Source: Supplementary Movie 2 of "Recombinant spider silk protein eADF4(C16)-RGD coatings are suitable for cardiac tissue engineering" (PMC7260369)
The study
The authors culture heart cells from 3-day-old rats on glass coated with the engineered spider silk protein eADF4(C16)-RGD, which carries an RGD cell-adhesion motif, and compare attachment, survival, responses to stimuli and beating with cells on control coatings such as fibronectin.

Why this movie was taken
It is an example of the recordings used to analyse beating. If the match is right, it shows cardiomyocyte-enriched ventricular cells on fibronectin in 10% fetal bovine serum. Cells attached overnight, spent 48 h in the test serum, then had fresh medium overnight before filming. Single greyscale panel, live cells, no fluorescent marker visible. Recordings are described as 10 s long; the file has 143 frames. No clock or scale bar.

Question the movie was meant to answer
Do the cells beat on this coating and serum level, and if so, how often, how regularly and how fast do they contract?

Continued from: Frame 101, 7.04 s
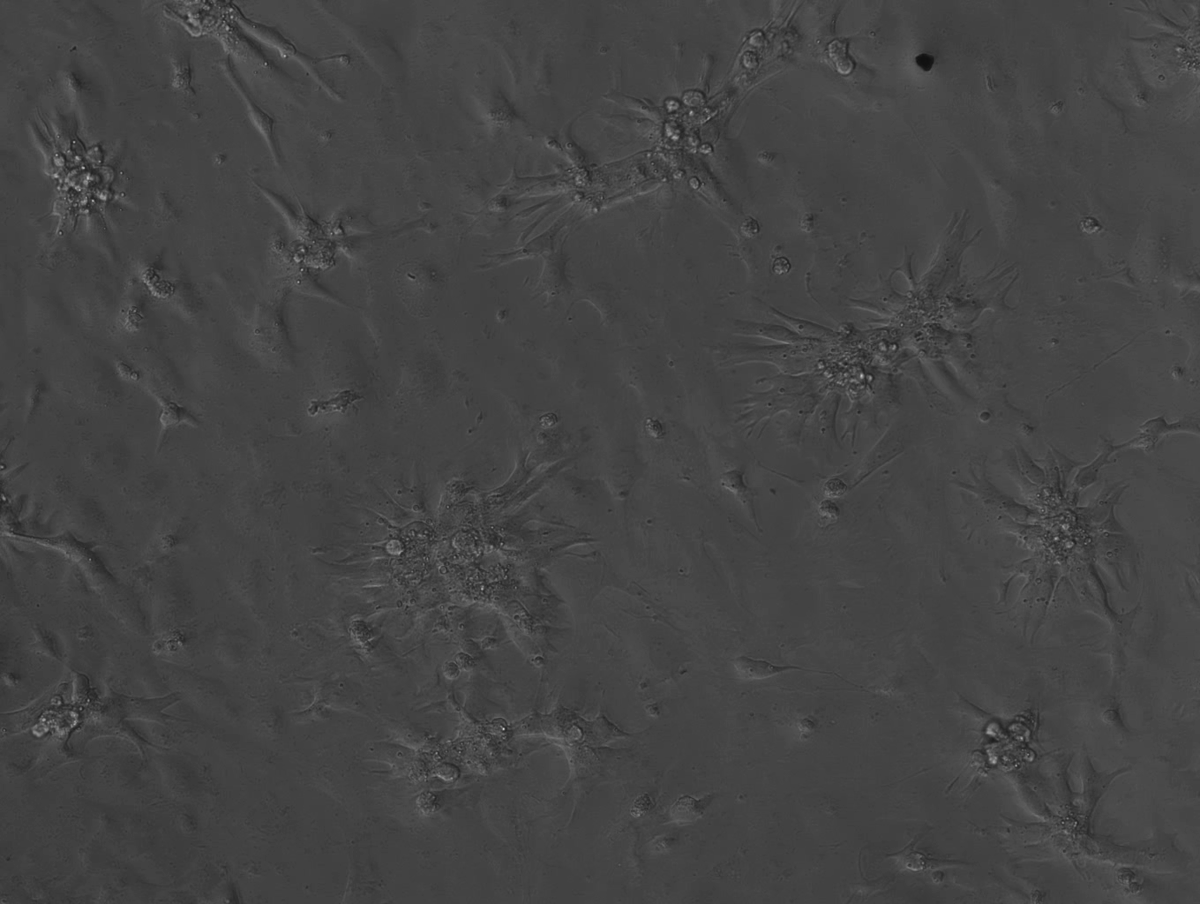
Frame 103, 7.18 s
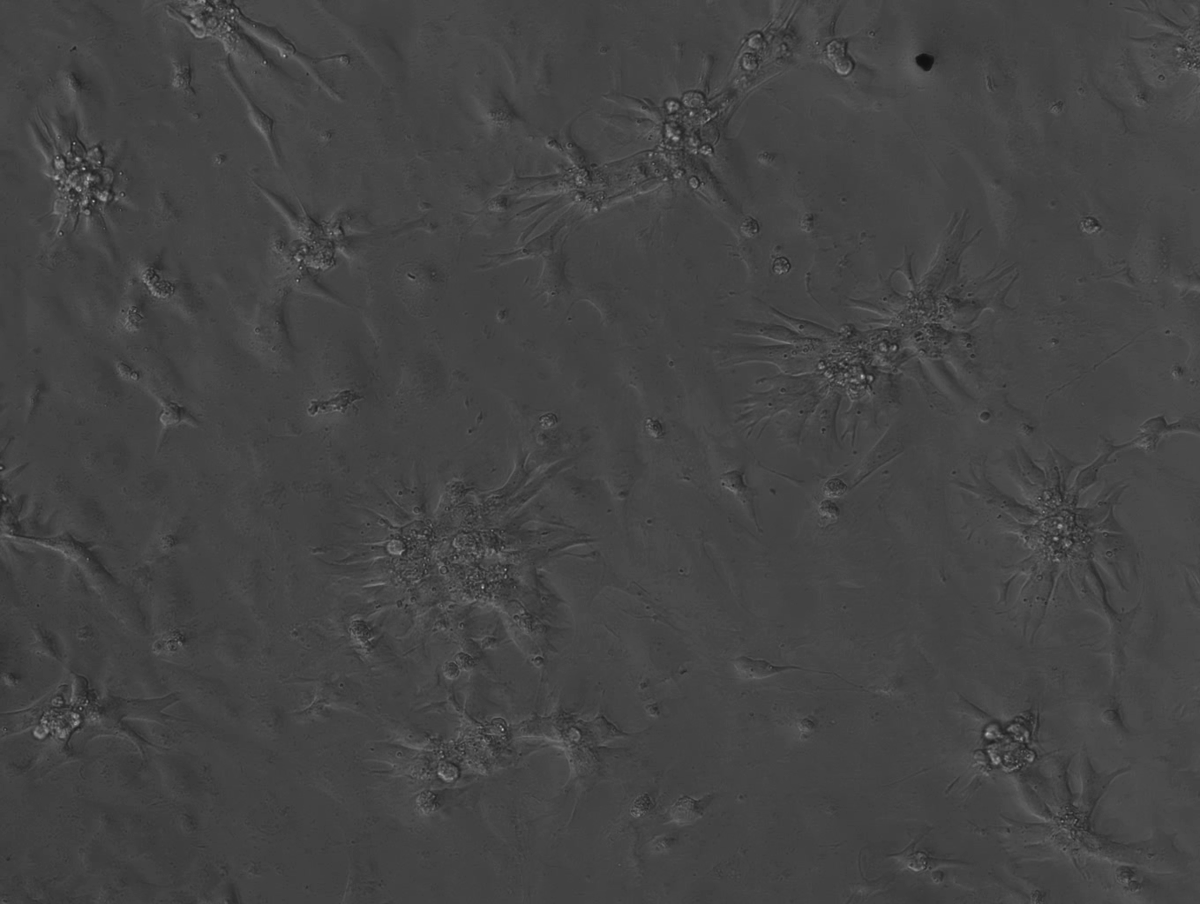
The excitation now crosses the field in the reverse direction. The radial island and the mounded island beyond it are about three-quarters contracted at 7.11 s, while the central pair is still at rest. By 7.18 s the central pair, the rosette and the other islands on that side are about two-thirds contracted. The rounded cell on the smaller central island turns from flattened to distinctly round and the large core gathers inward, while process tips and loose cells stay put. The branched island shows no recoil and stays contracted.

The sequence runs from the branched island at 7.01 s, to the radial island at 7.09 s, and the central pair and rosette at 7.16 to 7.17 s. It retraces the earlier sequence backward in about the same time, roughly 0.15 s. This fits one electrically coupled network that conducts both ways, with the leading site moved to the branched and double-cored side. It is hard to explain by independent islands.

Because of the reversal, intervals differ with position. They are about 2.8 s in the branched island, 2.95 s in the radial island and 3.1 s in the central pair, or 21 to 19 beats per minute. The network's rhythm slowed, and the change of direction added the rest of the difference.

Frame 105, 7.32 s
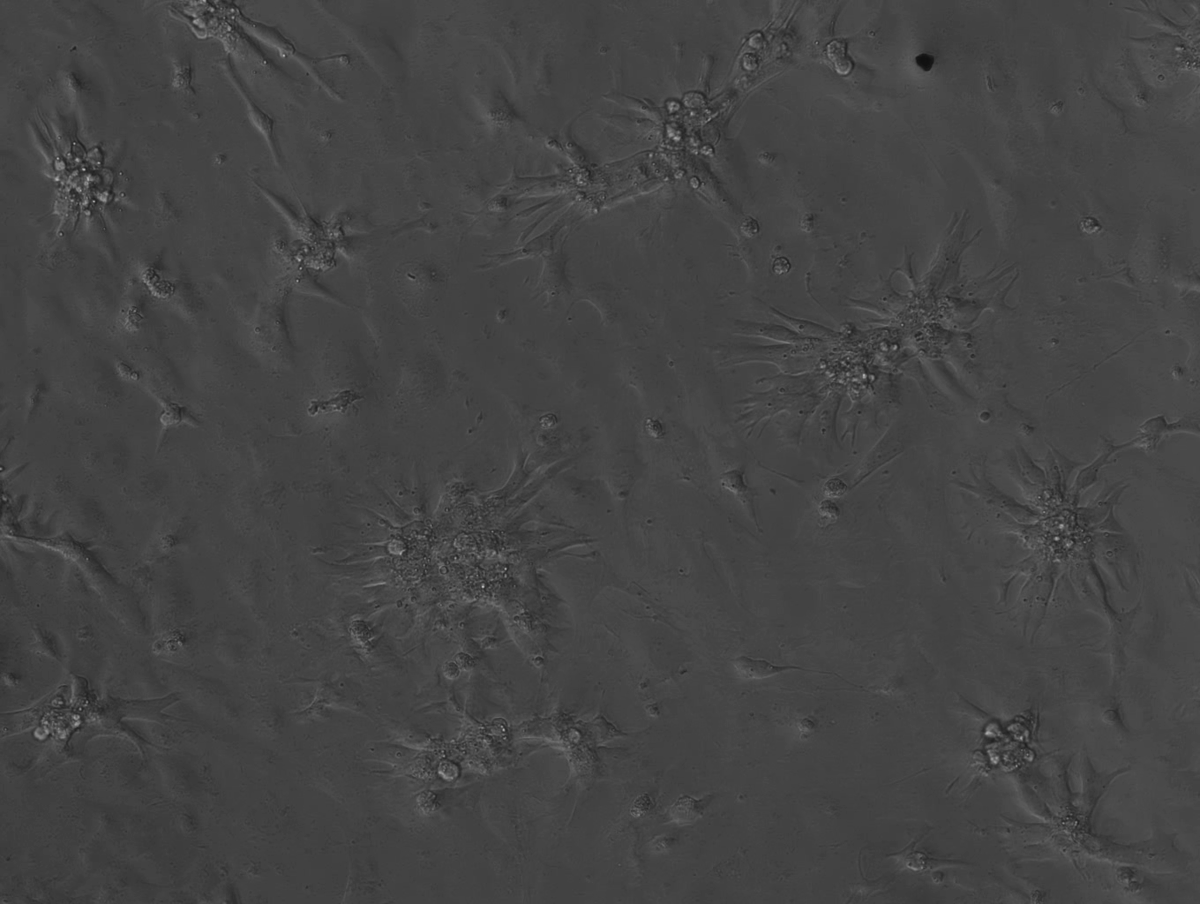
The central pair and the rosette reach full contraction while islands nearer the start of this beat begin to let go. Through 7.25 and 7.32 s the rounded cell on the smaller central island stays distinctly round, the cell on its bridge remains prominent, and the large core is close to its tightest. Calcium is probably still high enough to keep crossbridges cycling. In the second beat this cell flattened about 0.3 s after onset, so similar relaxation would begin near 7.45 s.

The branched island, which fired first, nevertheless remains at full contraction. Its core, strand and paired cells do not move back, in keeping with its long hold in the earlier beats. The mounded island beyond the radial one has lost about 40% of its movement by 7.32 s, and the radial island and one core of the double-cored island have also started back. The order of relaxation is therefore set by each island's own twitch duration as well as by when the excitation arrived. Rate and rhythm estimates are unchanged.

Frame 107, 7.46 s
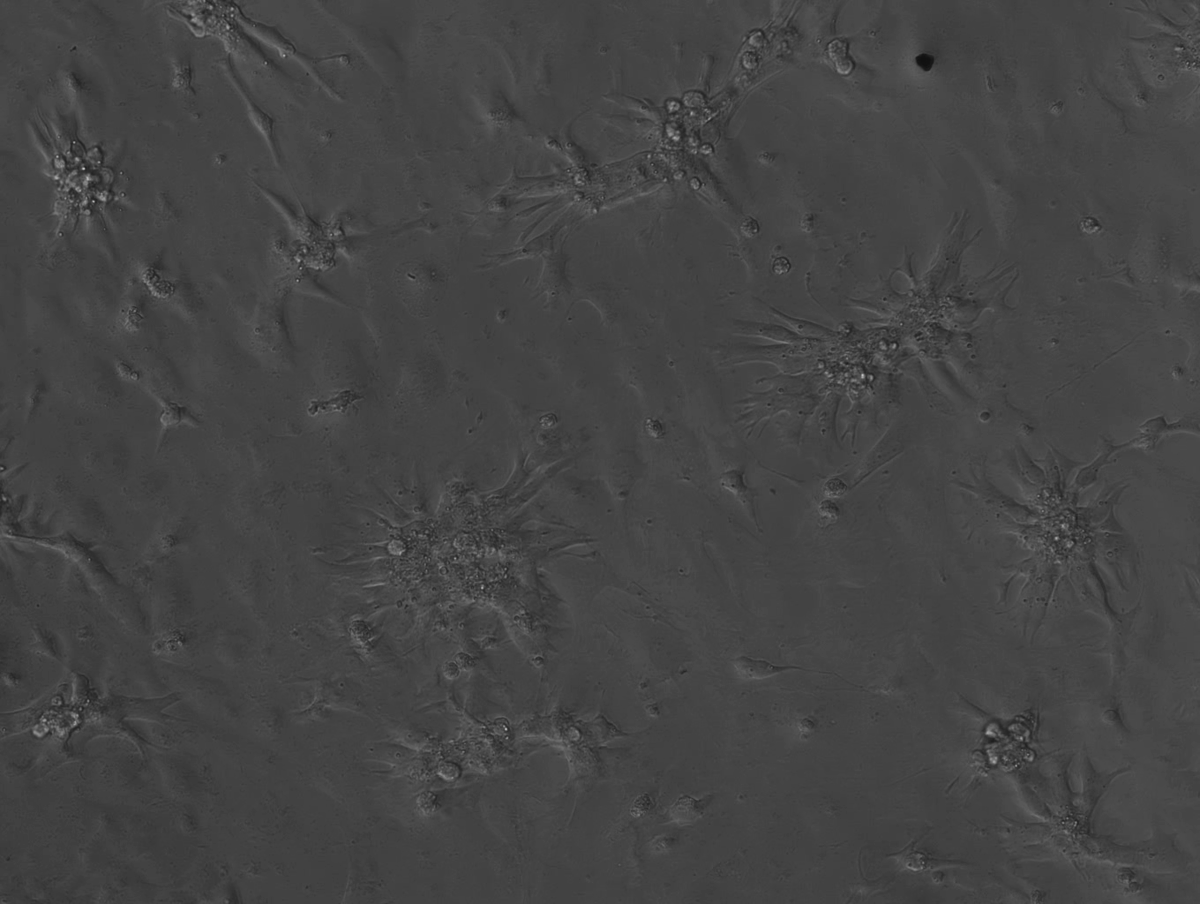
The central pair begins to relax. On the smaller island the rounded cell is still prominent at 7.39 s and flatter by 7.46 s, when the two islands keep about 70 to 80% of their movement. Process tips and nearby loose cells stay put. As calcium is removed and crossbridges detach, the tissue under this passive cell settles back. The rosette is about 40% relaxed.

The timing matches the predicted 7.45 s, about 0.3 s after onset, as in the earlier beats. It falls about 3.1 s after the previous flattening, agreeing with the onset interval. The longer cycle therefore comes from a longer rest, with contraction lasting about as long as before, which points to pacemaking or the path of excitation rather than slower calcium removal.

The branched island's core and strand cells are starting back, with about 10 to 15% of the movement released by 7.46 s. The radial island and one core of the double-cored island have lost about 60% of theirs, and the mounded island beyond the radial one about 80%.

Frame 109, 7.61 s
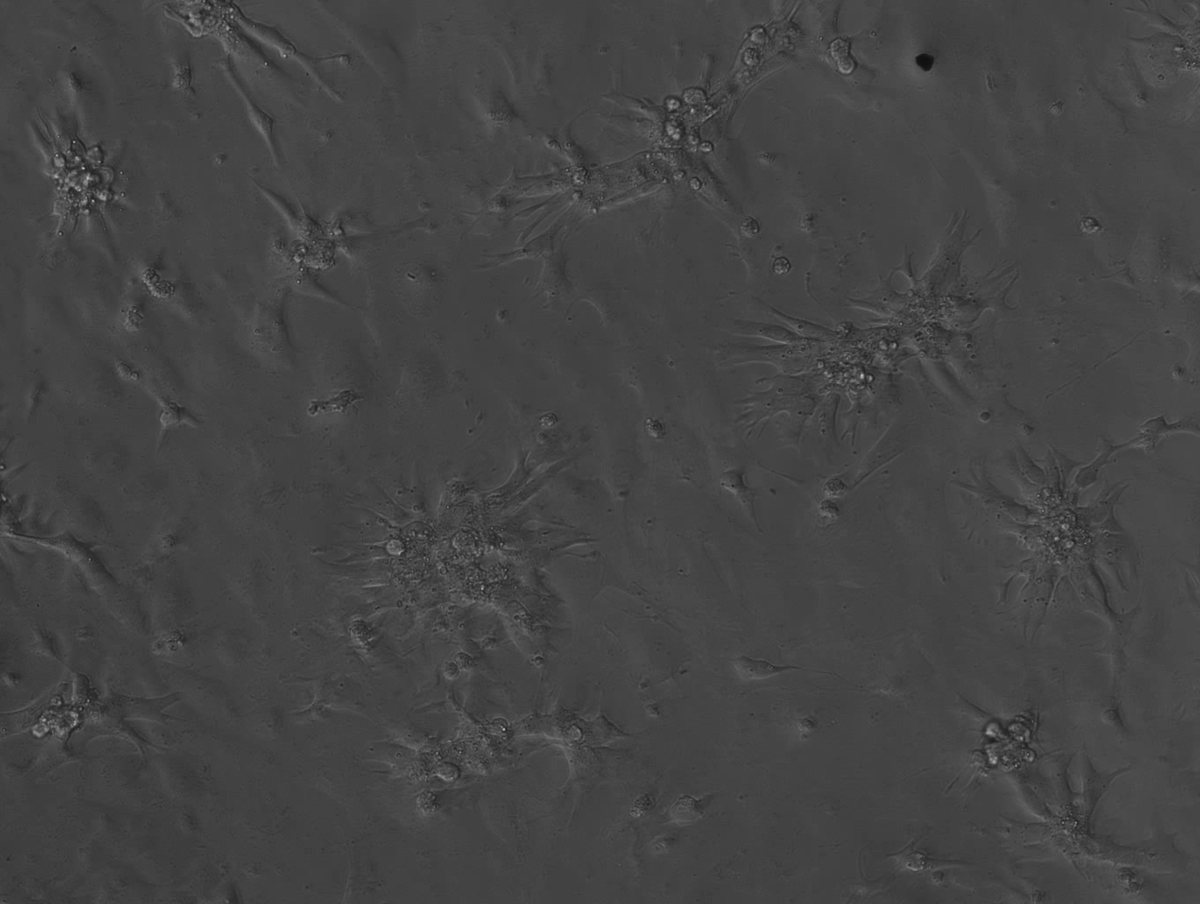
The branched island relaxes from its third twitch and the rest of the field completes its recoil. Between 7.46 and 7.61 s the rounded cells on the branched core and along the upper strand move back away from the strand and core, and the paired cell slides back out, while the debris and nearby loose cells stay put. The half-return is near 7.54 s, about 0.53 s after half-contraction, compared with 0.50 s in the earlier beats, and about 2.85 s after the previous half-return. Contraction therefore lasts as long as before or very slightly longer, and its peak movement is unchanged, so the slower pace comes from a longer rest.

The central pair goes from three-quarters contracted to less than a fifth over the same interval, as the large island's core spreads out again while the process tips hold. Falling calcium and detaching crossbridges let the anchored processes draw the core back. The double-cored and radial islands reach rest too. The branched and central islands now finish together because the branched island started first but holds longer, whereas in the earlier beats it both started and finished last.

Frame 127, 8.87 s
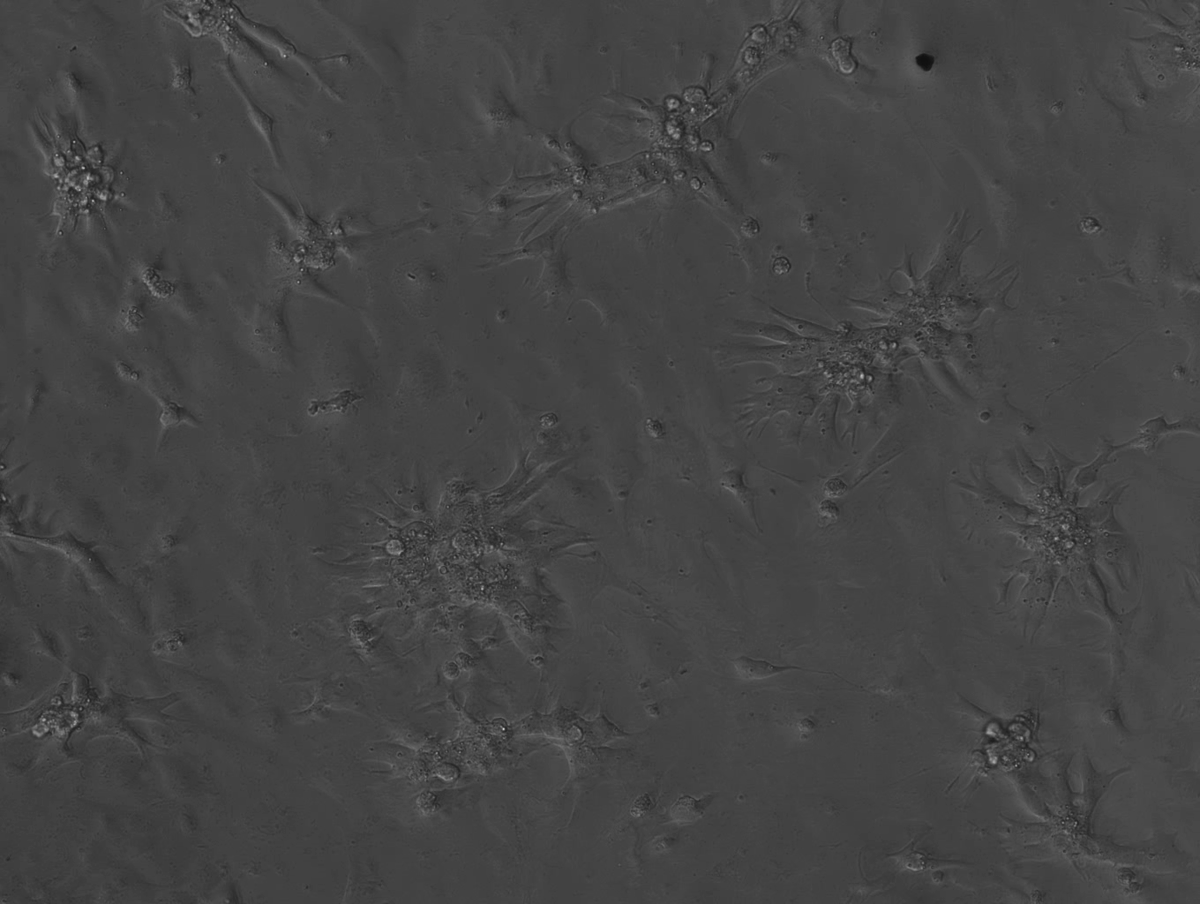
The islands are probably resting again, for the third time. From 7.61 to 8.87 s the branched island's core and strand cells stay in their relaxed position, and the paired cell beside the strand does not tilt. In the central pair, the surface cells show no new rounding and the large island's core, processes and process tips hold their places. The double-cored and radial islands show only faint texture changes that do not build in one direction. A twitch as long as the earlier ones should have shown, though a weak or very brief one could be missed.

With relaxation over and no extra beats, the cells are probably in diastole, with low calcium and a slow drift toward threshold. This pause fits the long rests between the earlier beats, but cannot show whether the slowing continues. Intervals of 2.5 to 3.1 s would put the next beats at roughly 9.5 to 9.9 s in the branched island and 9.7 to 10.3 s in the central pair, so the recording may end before the pair fires again.

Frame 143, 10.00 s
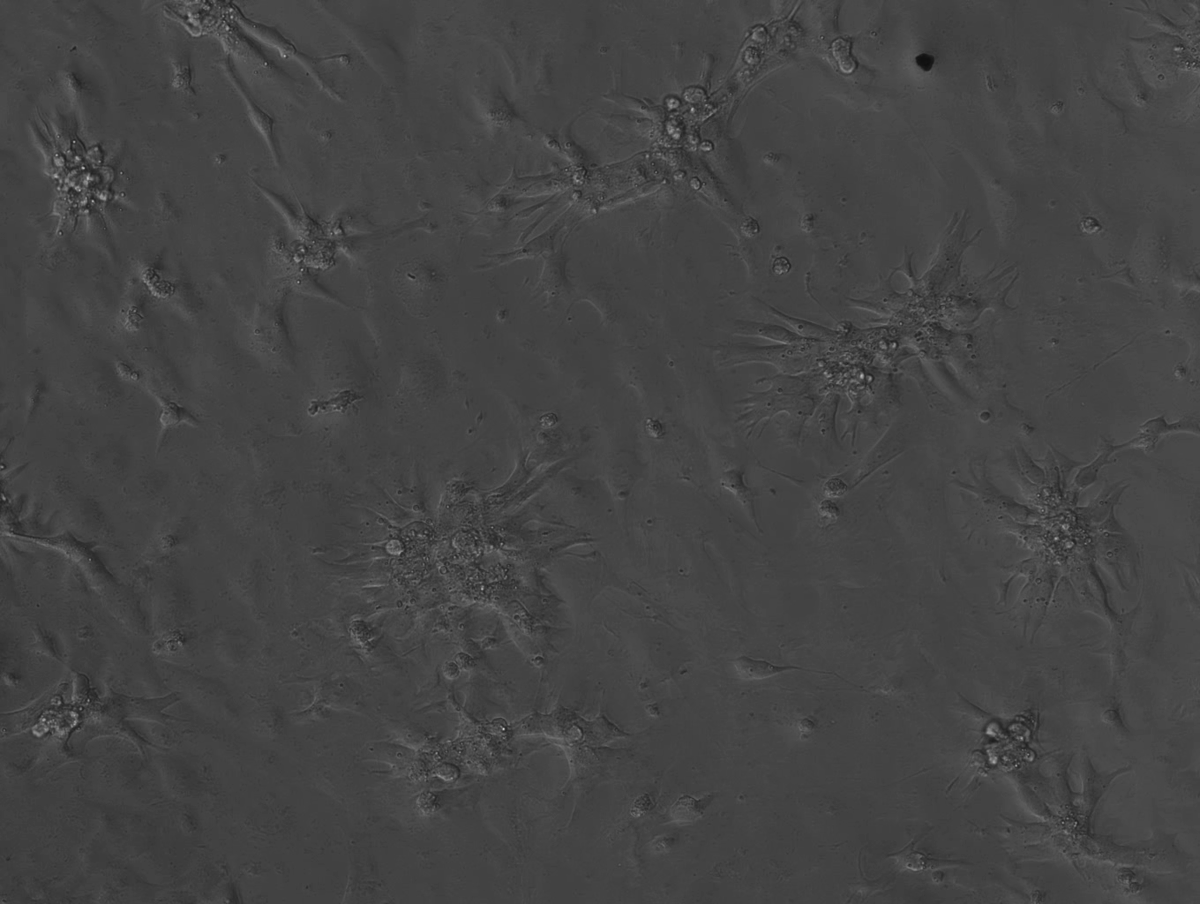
The islands are still in diastole as the recording ends. The branched island's core, strand cells and paired cell keep their resting positions through 10.00 s. The central pair's surface cells do not round up, the rosette and the double-cored and radial islands stay still, and the large island's granular core shows only fine texture changes that do not build. A twitch like the earlier three would have been obvious.

The branched island has therefore missed its predicted 9.5 to 9.9 s beat. Its rest has lasted at least 3.0 s since onset, longer than its two earlier intervals of about 2.56 and 2.8 s, so its pace is now about 20 per minute or lower. The central pair is not overdue at 2.8 s, given its last interval of 3.1 s.

The cells beat slowly, roughly 19 to 24 per minute, with lengthening cycles. Slower diastolic depolarisation at the leading site is a plausible cause, and cooling during filming is another. Three beats are too few to settle regularity. The islands do behave as a coupled network, since all of them took part in every beat and in an orderly sequence that reversed once, although what carries the coupling is not visible.

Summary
These are probably neonatal rat heart cells gathered into about a dozen islands, with thick cores and processes anchored to the coating. Three times in 10 s every island pulls inward toward its core and returns, while process tips, loose cells and debris hardly move. The usual cause, known from other work, is an action potential that releases calcium and shortens sarcomeres, with relaxation as calcium is removed. Neither voltage nor calcium is visible here.

The first two beats start at a rosette island (1.48 and 4.04 s) and reach the central pair (1.53, 4.08 s), the radial island (1.60, 4.15 s) and then the branched and double-cored islands (1.63 to 1.66 and about 4.20 s). The third runs the other way: branched and double-cored islands at 7.01 to 7.03 s, radial at 7.09 s, central pair and rosette at 7.16 to 7.17 s. The branched island stays shortened for about 0.5 s and the central pair for about 0.3 s in each beat. Between beats the islands rest, and no fourth beat appears by 10.00 s. A few small stellate cells between islands twitch slightly with them. The very flat cells show no clear contraction.

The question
The cells beat. Intervals are about 2.55 s everywhere for the first cycle, then 2.8 s in the branched island, 2.95 s in the radial island and 3.1 s in the central pair, or roughly 19 to 24 beats per minute. The branched island then rests at least 3.0 s. The rhythm slows and is only roughly regular, but two intervals cannot settle that. Shortening takes about one or two frames (0.07 to 0.14 s) and the main part of relaxation about 0.15 to 0.25 s, so contraction is faster than relaxation. Shortening speed in real units cannot be given without a scale bar. The condition is uncertain. Two other recordings from the study show flat sheets and a third shows similar islands, which suggests that this one may be on the silk coating rather than fibronectin. One movie cannot show a coating or serum effect.

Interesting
1. The islands act as one network that conducts both ways. The same order of firing, repeated and then reversed, takes 0.15 to 0.18 s to cross the field. If the rounded cells are roughly 10 micrometres wide, this is only several millimetres per second, far below the roughly 40 cm/s of continuous heart-cell strands. Relay through non-excitable cells could explain it, since myofibroblasts can bridge about 300 micrometres with a marked delay [PMC5081362]. Confidence is high for the order and low for the carrier. Mechanical coupling through the coating is an alternative. Fast voltage or calcium imaging, a gap-junction blocker, or cutting the flat cells would test this.

2. The leading site moved when the rhythm slowed. The rosette side was about half a second late and the branched side fired first. Changing activation sites are known in other neonatal rat cultures [PMC4452796]. A slowing leading pacemaker, perhaps from cooling, is a plausible cause, with low confidence from three beats. Longer, temperature-controlled recordings with HCN or sodium-calcium exchange block would test it.

3. Twitch size and duration hardly change as rests lengthen, yet duration differs between islands in the same dish. This points to stable calcium handling within each island and to differences in action potential, calcium removal or mechanical load between them. Confidence is high for the pattern and low for the cause. Calcium imaging with traction force microscopy would test it.

